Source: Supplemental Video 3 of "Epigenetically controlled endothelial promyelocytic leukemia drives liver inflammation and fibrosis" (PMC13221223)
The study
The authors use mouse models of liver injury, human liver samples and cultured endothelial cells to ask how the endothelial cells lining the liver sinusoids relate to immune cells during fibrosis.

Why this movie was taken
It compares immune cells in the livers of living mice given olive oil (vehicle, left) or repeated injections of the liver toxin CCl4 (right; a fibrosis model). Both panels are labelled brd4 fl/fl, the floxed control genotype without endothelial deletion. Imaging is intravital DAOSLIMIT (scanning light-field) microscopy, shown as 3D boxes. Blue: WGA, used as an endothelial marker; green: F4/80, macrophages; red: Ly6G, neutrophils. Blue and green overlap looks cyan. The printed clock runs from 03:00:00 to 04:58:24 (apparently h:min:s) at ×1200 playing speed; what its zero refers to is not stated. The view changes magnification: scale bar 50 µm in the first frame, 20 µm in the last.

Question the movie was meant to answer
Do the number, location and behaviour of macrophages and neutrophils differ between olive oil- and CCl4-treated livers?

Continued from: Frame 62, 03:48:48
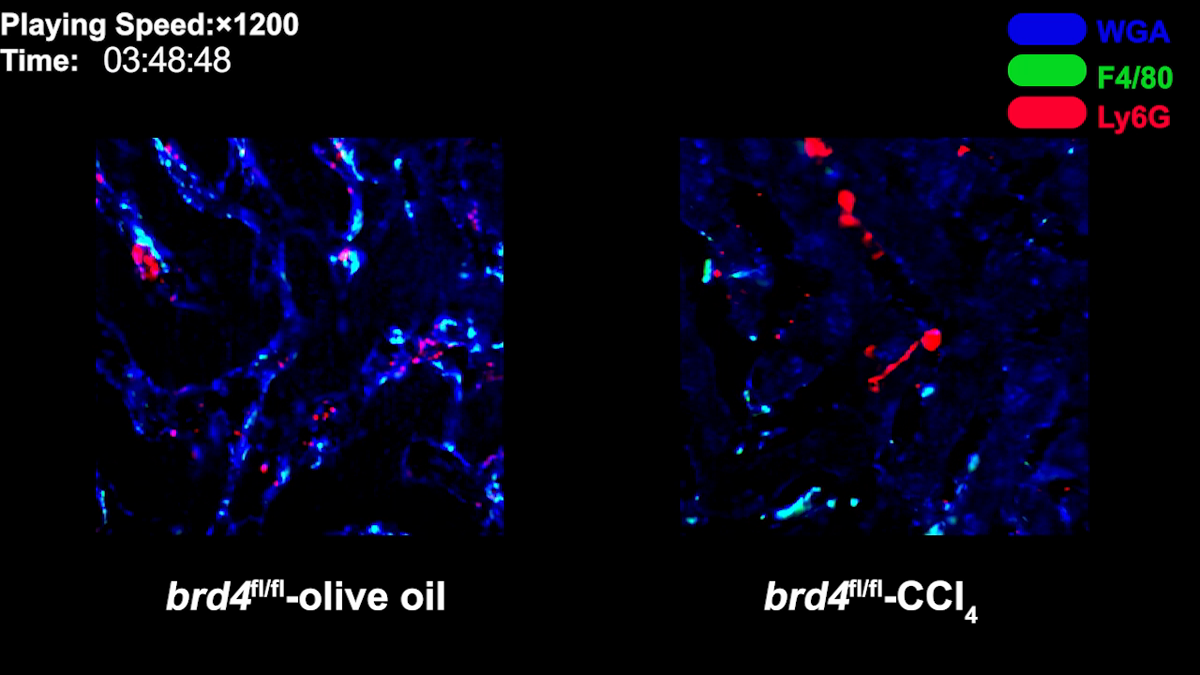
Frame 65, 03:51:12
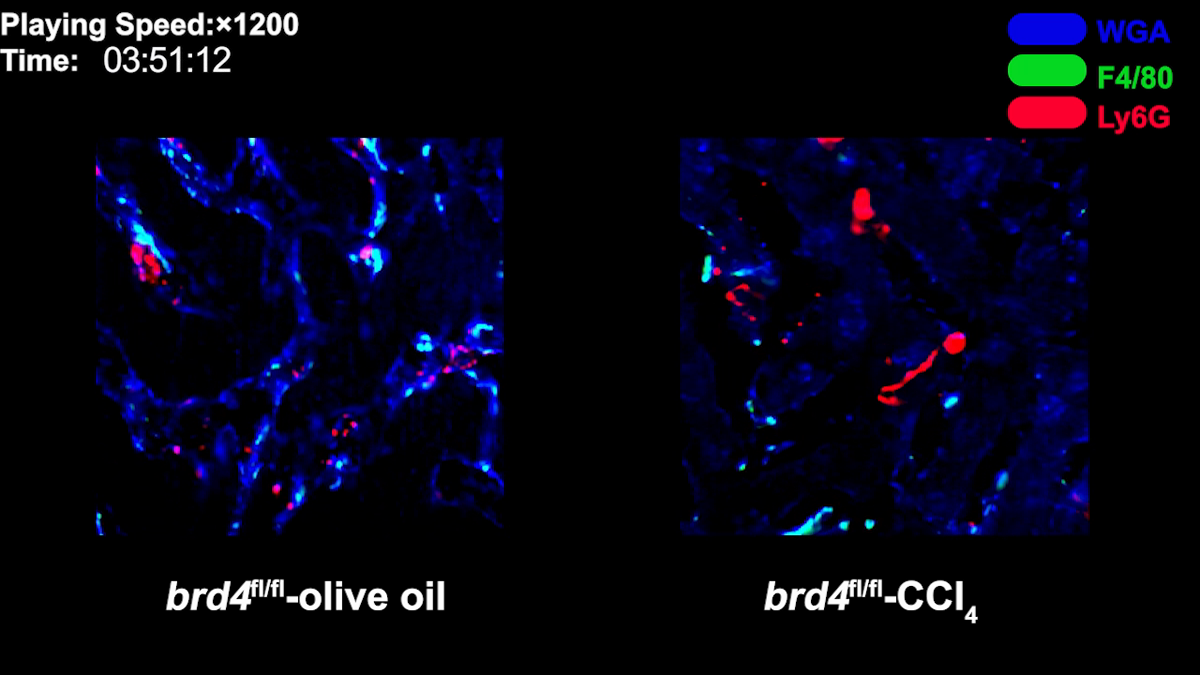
In the CCl4 liver, the upper neutrophil is probably withdrawing its forward reach rather than advancing. The small Ly6G pieces ahead of it fade or draw closer, as the main body becomes larger and more solid, with only short lobes left at its front. A thin protrusion pulled back into the cell fits best, so the advance I suggested earlier did not continue; pieces leaving the imaged depth remain possible.

Beside the F4/80 macrophage at the field's edge, new Ly6G signal appears within 48 seconds and becomes a curved, broken outline. It is probably a neutrophil entering the imaged depth and bending around a wall or cell. The macrophage does not visibly reposition.

The central neutrophil keeps its rounded head, while its tail thickens at the far end and lengthens slightly more than the enlarging view explains. The off-axis spot persists but weakens, so its identity stays open.

In the vehicle liver, the neutrophil cluster and small Ly6G specks keep their places.

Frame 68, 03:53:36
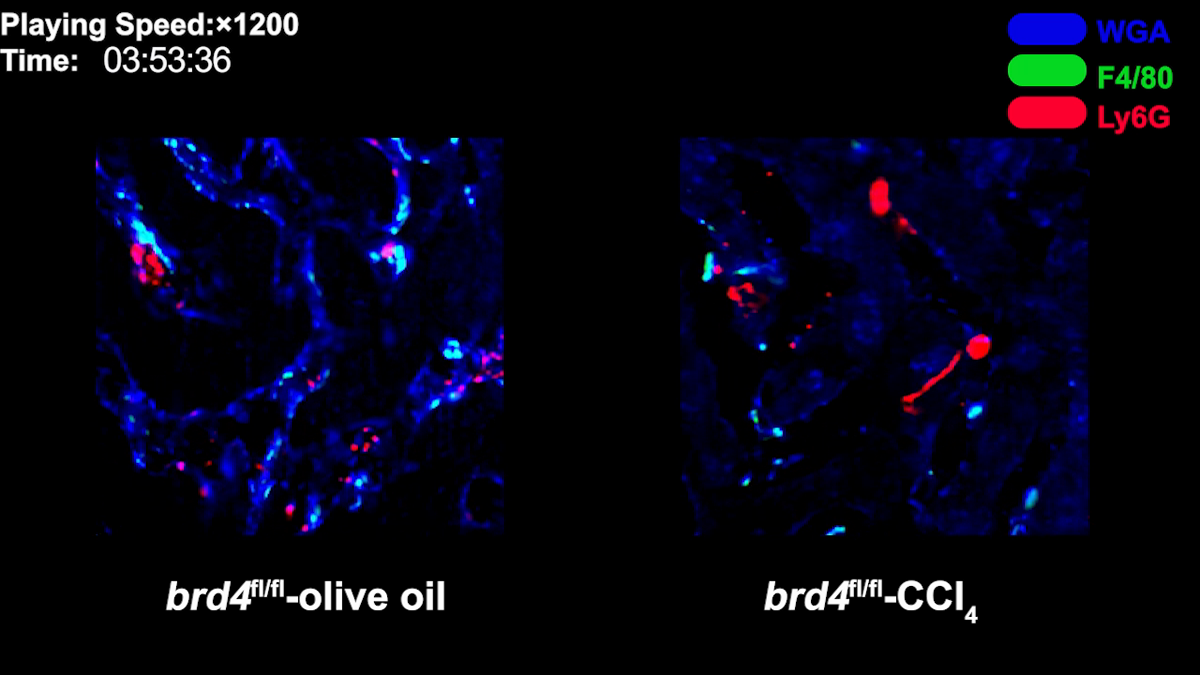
In the CCl4 liver, the upper neutrophil is probably reaching forward again, so the withdrawal I described was only a pause in repeated probing. Its short front lobes first draw out into a foot along the path toward the central neutrophil. By the end, a compact oval body has a thin Ly6G piece ahead of it, with only a faint link. Faint WGA signal now lines much of this path between the two neutrophils, strengthening the idea of a shared sinusoid.

The central neutrophil keeps its rounded head, while its tail becomes straighter and smoother and loses much of its thickened far end. Because the tail grows no more than the enlarging view, the rear is probably being drawn in slowly. The off-axis spot has faded, arguing against a stable neighbouring cell.

Beside the edge macrophage, the curved Ly6G outline fills into a patchy cluster, consistent with a neutrophil rounding up; the macrophage stays fixed.

In the vehicle liver, the neutrophil cluster and the Ly6G patch against F4/80 remain in place.

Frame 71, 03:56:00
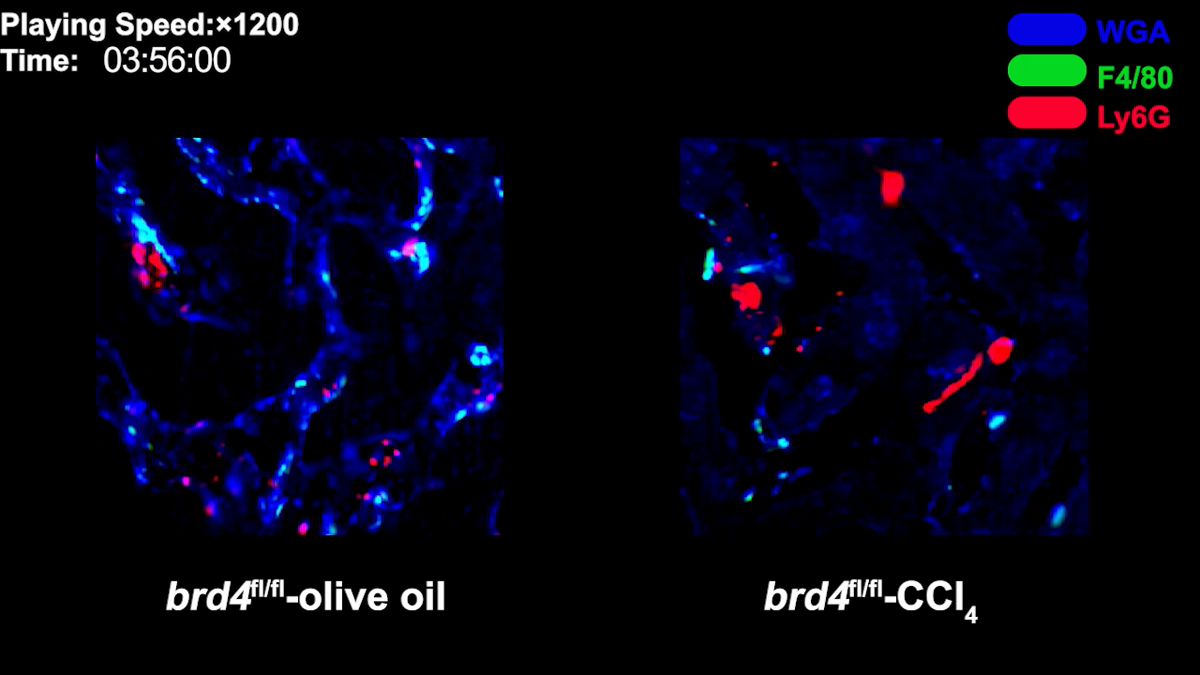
In the CCl4 liver, the neutrophil beside the edge macrophage is consolidating. Its patchy Ly6G cluster becomes one solid, cell-sized body by 03:55, while small pieces appear on the side away from the macrophage. A neutrophil drawing in its extensions, with thin parts or fragments left behind, fits this, although more of the cell entering the imaged depth could also contribute. The adjacent F4/80 signal keeps its shape and place, so nothing here shows the macrophage engulfing it.

The upper neutrophil loses its forward reach again: the thin piece ahead dims within 48 seconds and is then gone, as the body becomes broader and blunter. Retraction is likely, so the renewed extension I described was brief and produced no clear advance. The central neutrophil keeps its rounded head; its tail loses the small irregular end and thickens without clear lengthening, so it is reshaping in place.

In the vehicle liver, the neutrophil cluster and the Ly6G patch against F4/80 remain fixed, consistent with continued arrest and captured label.

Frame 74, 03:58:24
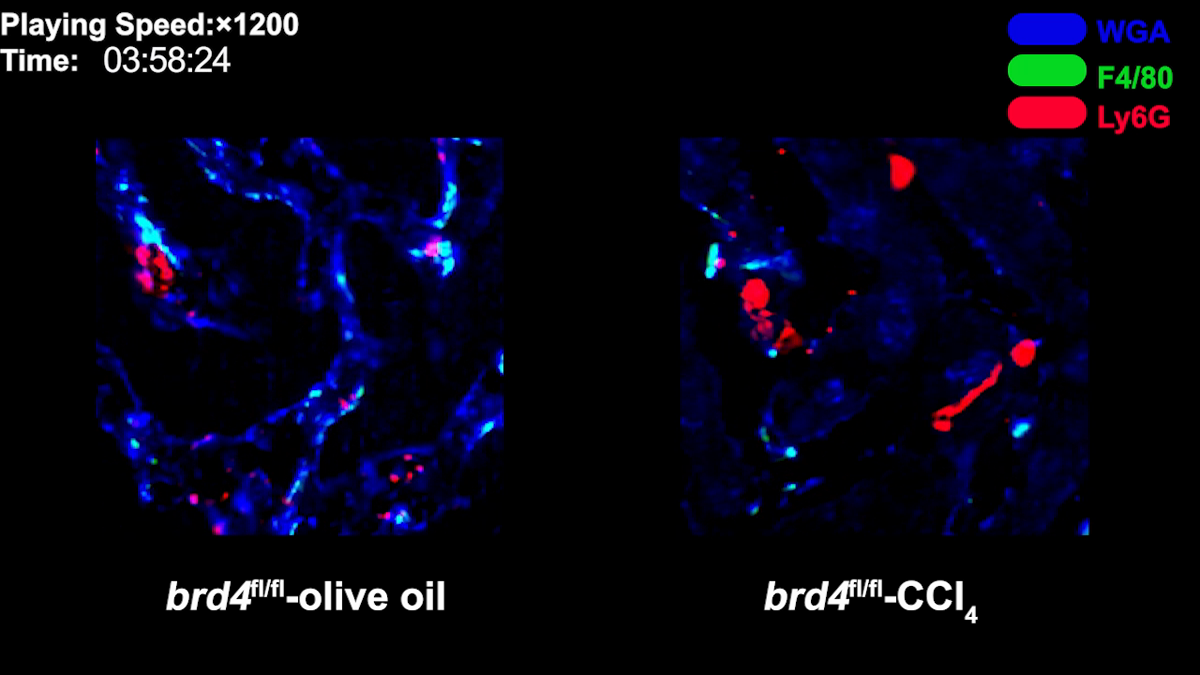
In the CCl4 liver, the neutrophil beside the edge macrophage is probably spreading away from it. Its solid body keeps its place, while the small Ly6G pieces on its far side join into a curved, looping outline by 03:57 and then fill into a patchy second mass. This weakens my reading that those pieces were left behind by a contracting cell: a broad, thin extension, or a second neutrophil entering the imaged depth, now fits better. The neighbouring F4/80 signal stays fixed, so there is still no sign of engulfment.

The upper neutrophil is probably changing polarity. At 03:56:48–03:57:36 a faint tail remains on the side facing the central neutrophil, while a longer Ly6G streak appears beyond the opposite end of the body. Both then fade and the body is blunt again, so it has tested the way back without yet moving. The central neutrophil keeps its rounded head, and its tail lengthens only about as much as the view enlarges. A small knob appears at the tail's far end, but only in the last frame.

In the vehicle liver, the neutrophil cluster, the Ly6G patch against F4/80 and the grouped specks keep their arrangement, so arrest continues.

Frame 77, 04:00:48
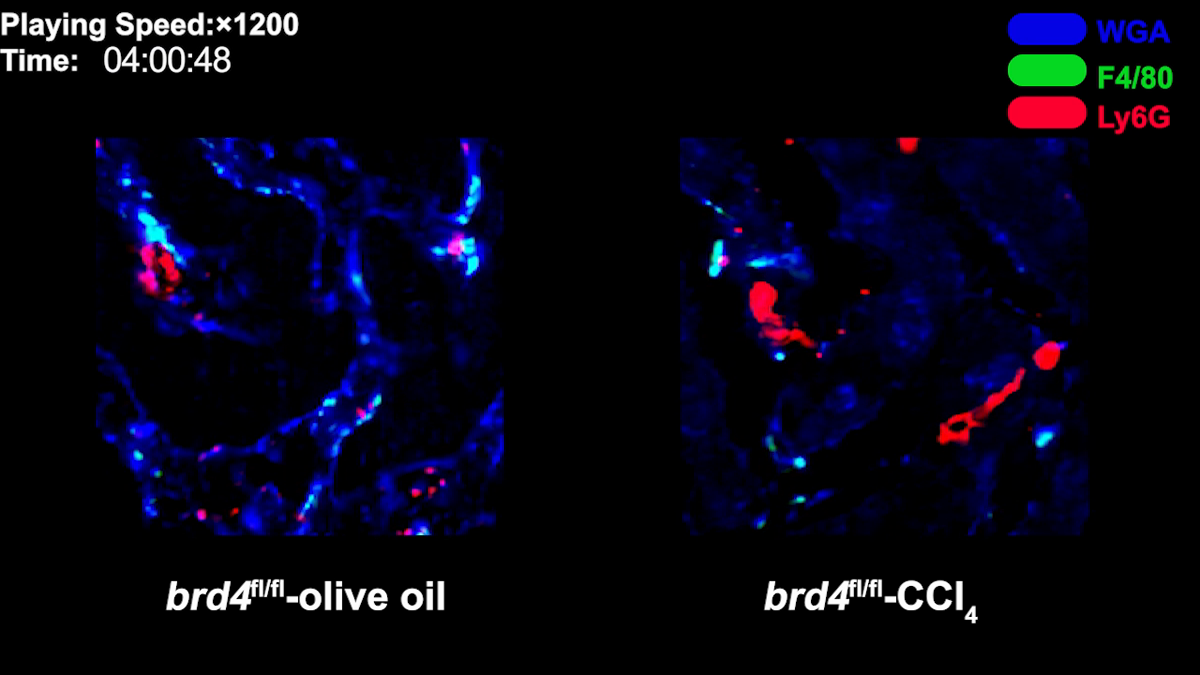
In the CCl4 liver, the upper neutrophil has probably reversed, ending its probing toward the central neutrophil. Its blunt body shifts about a cell length the other way, well beyond the drift of nearby tissue, and is mostly out of view by the end. Most of this happens within the first 48 seconds, so its crawling is uneven; cropping hides its destination.

Beside the edge macrophage, the neutrophil's solid body stretches and joins the patchy second mass, which narrows into an irregular trailing strand by 04:00:48. This favours one cell with an extension over the second neutrophil I considered, while the macrophage stays fixed. The central neutrophil keeps its rounded head, but the knob at its tail's far end persists and broadens into a small looped fork. The tail end is probably spreading around an obstacle or into a branch, with little lengthening beyond the enlarging view.

In the vehicle liver, the neutrophil cluster and Ly6G specks remain in place.

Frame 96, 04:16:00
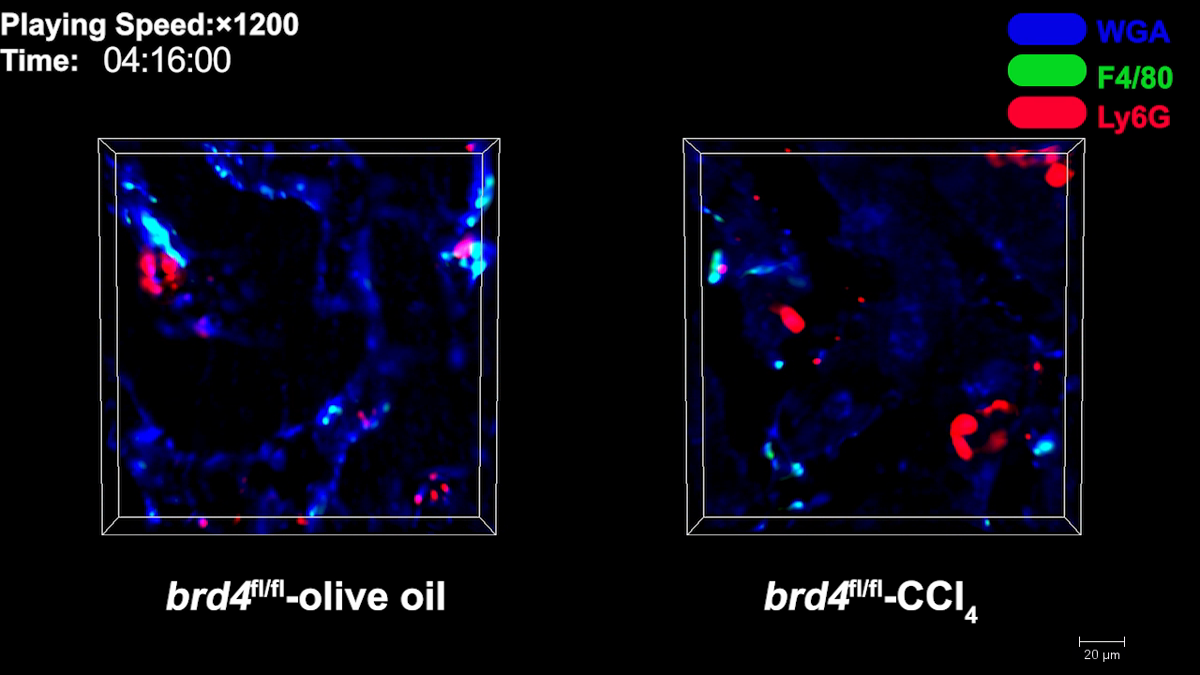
In the CCl4 liver, the central neutrophil probably breaks its long hold and crawls away through its own extension. Its rounded body stays put until about 04:09. The body and extension then merge into a thick rod, and by 04:16:00 the original site is nearly empty, with a curved body at the far end of the extension, about 50 µm away. I therefore had its polarity wrong: the "tail" was the exploring front and the "head" the anchored rear. Loss of one of two cells from the imaged depth remains possible.

Beside the edge macrophage, the neutrophil moves into its trailing strand by 04:05:36 and on to the line of stationary Ly6G specks, where it disappears by 04:08:48. The neutrophil seen at 03:32–03:37 left by the same way. At 04:07:12, while this body is still visible there, a thin Ly6G outline appears back near the macrophage and later compacts into an oval body. Because the two are present together, a second neutrophil occupying the vacated place fits better than the first one reversing. Other Ly6G bodies enter at the upper corner, while macrophages stay fixed.

In the vehicle liver, the neutrophil cluster remains arrested. WGA dims along vessels that keep their course, probably an imaging change rather than endothelial loss.

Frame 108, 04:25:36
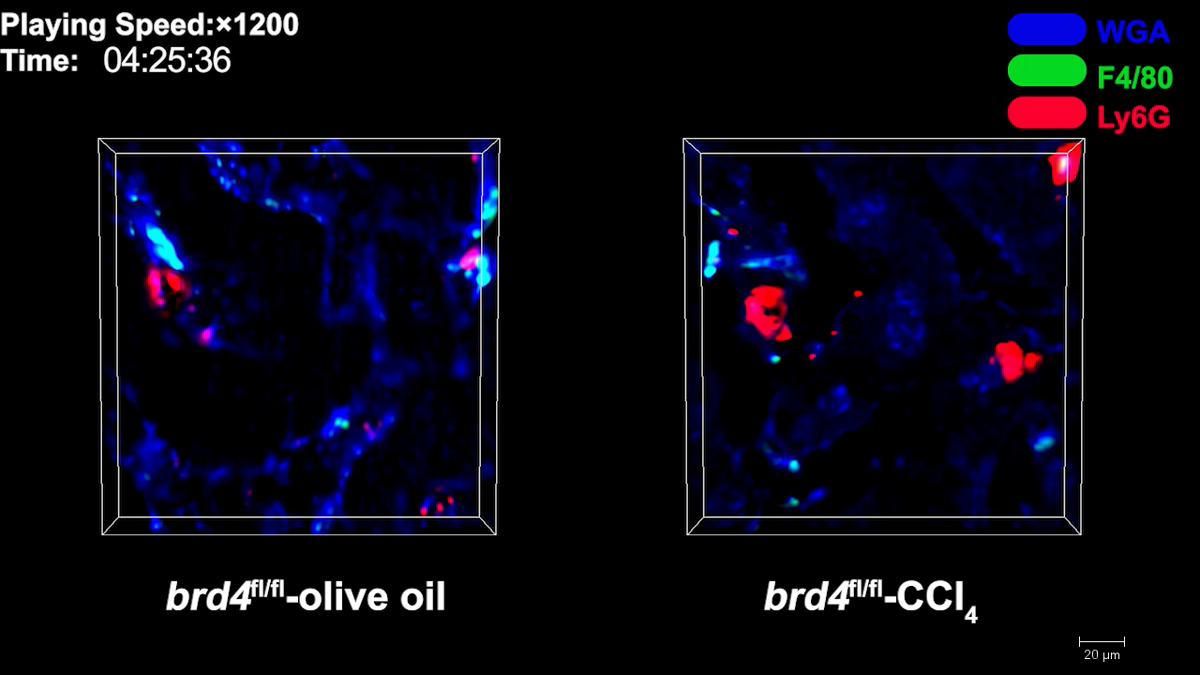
In the CCl4 liver, the migrating neutrophil turns round: it crawls back toward the site it left at about 04:09. Both neutrophils in full view move in two steps, a thin, branching front spreading first and the bulk of the cell then emptying into it. The formerly central neutrophil sends broken Ly6G strands back up beside its old track while its body stays put. From about 04:20 to 04:24 that body shrinks, shifts toward the strands and vanishes as a dense mass fills in about 40 µm away, only some 15 µm from where its rounded body had sat. Its overall Ly6G signal shifts near 4 µm/min. This ordered transfer favours one crawling cell over two cells or separate fragments. Actin-driven protrusion followed by myosin contraction at the rear is the probable mechanism, and the return suggests searching within a small area rather than travel toward a distant target.

Beside the edge macrophage, the oval neutrophil casts a curved outline that closes into a ring, then is absorbed as the ring thickens. It probably wraps an obstacle or channel wall. The macrophage stays fixed. Ly6G bodies at the upper corner become compact, but cropping hides whether they cluster.

In the vehicle liver, the neutrophil cluster drifts only with its neighbouring macrophage, so arrest continues.

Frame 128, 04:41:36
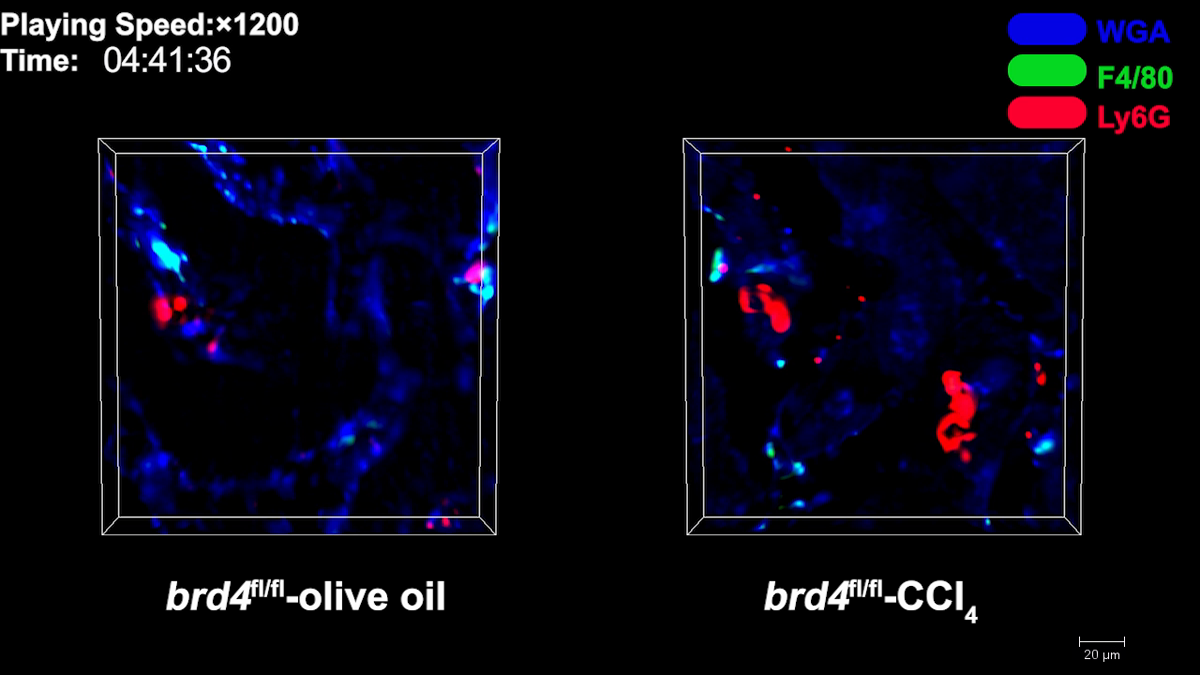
In the CCl4 liver, the migrating neutrophil repeats its reach-then-empty cycle and curves round to ground it held at 04:16–04:19. By 04:28 a curved Ly6G outline appears about 30 µm ahead, beyond a patch of WGA signal, and closes into a ring. The body behind it shrinks, and from 04:35 to 04:38 a dim, blurred Ly6G body crosses the WGA patch toward the ring, which then fills by 04:39. The cell's bulk is therefore probably squeezing through a passage deeper in the tissue, though a second neutrophil cannot be excluded. Smaller pieces farther along become a second looped front by 04:41:36, within about 5 µm of where the body sat at 04:17. Net progress is roughly 2 µm/min, in bursts. Small Ly6G pieces remain near the site it has just left, perhaps shed fragments.

The neutrophil beside the edge macrophage keeps shifting its bulk between lobes without travelling. The Ly6G spot on that fixed macrophage, present since the first frame, is dim at about 04:26 and clear again by 04:36, probably a shift in depth. The upper-corner neutrophil leaves view.

In the vehicle liver, the cluster condenses into two compact bodies beside the same macrophage, so it remains held while changing shape.

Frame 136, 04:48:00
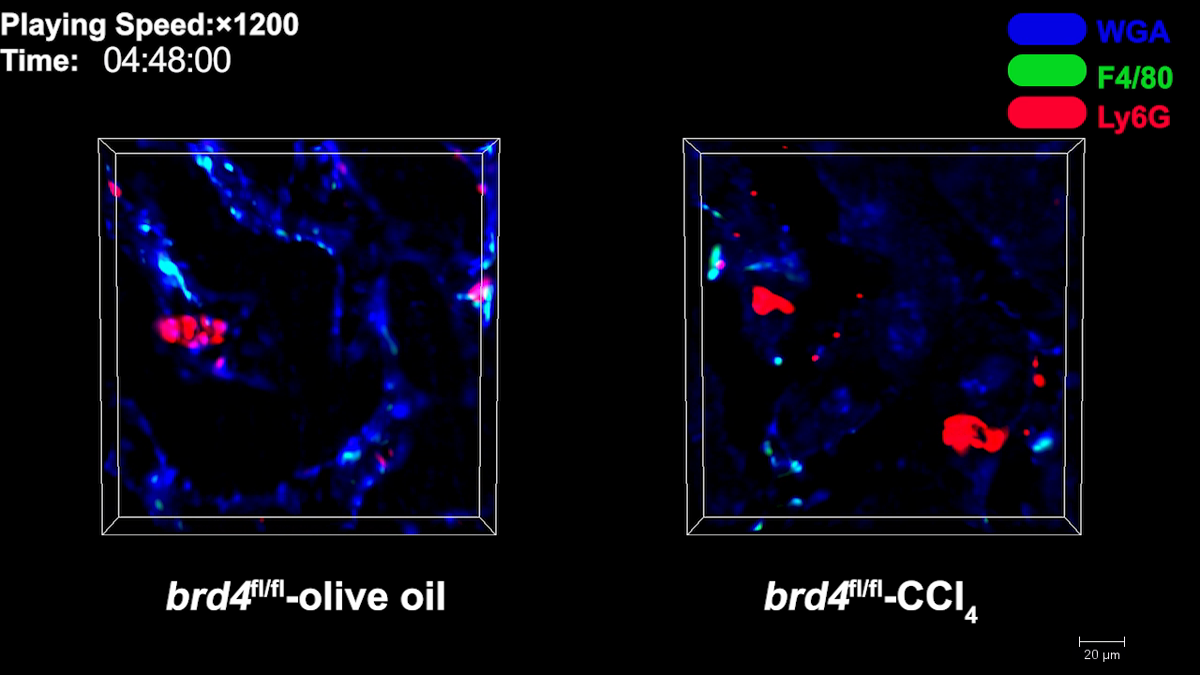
In the CCl4 liver, the migrating neutrophil completes another transfer into its looped front and then changes direction. Its rear lobe thins to a strand by 04:44 and is gone by 04:47, as the ring fills. A short extension along the previous course fades, while a new lobe spreads toward the nearby F4/80 macrophage. Competing protrusions, with only one kept, fit a cell choosing its path. Its bulk advances about 2 µm/min.

The neutrophil beside the edge macrophage draws its far lobe back and ends as one compact body without net travel. The Ly6G spot on that macrophage persists. It has been there since the first frame, before this contact began, so it did not come from this neutrophil; captured antibody or material from an earlier cell would fit.

In the vehicle liver, the arrested pair becomes a lobed Ly6G cluster about 30 µm wide, gaining material along one side over several minutes while its original bodies stay put. Neutrophils may be joining or spreading there, but vessels and other Ly6G specks also brighten, so a shift in imaged depth could explain part of it. Vehicle neutrophils are therefore not simply inert.

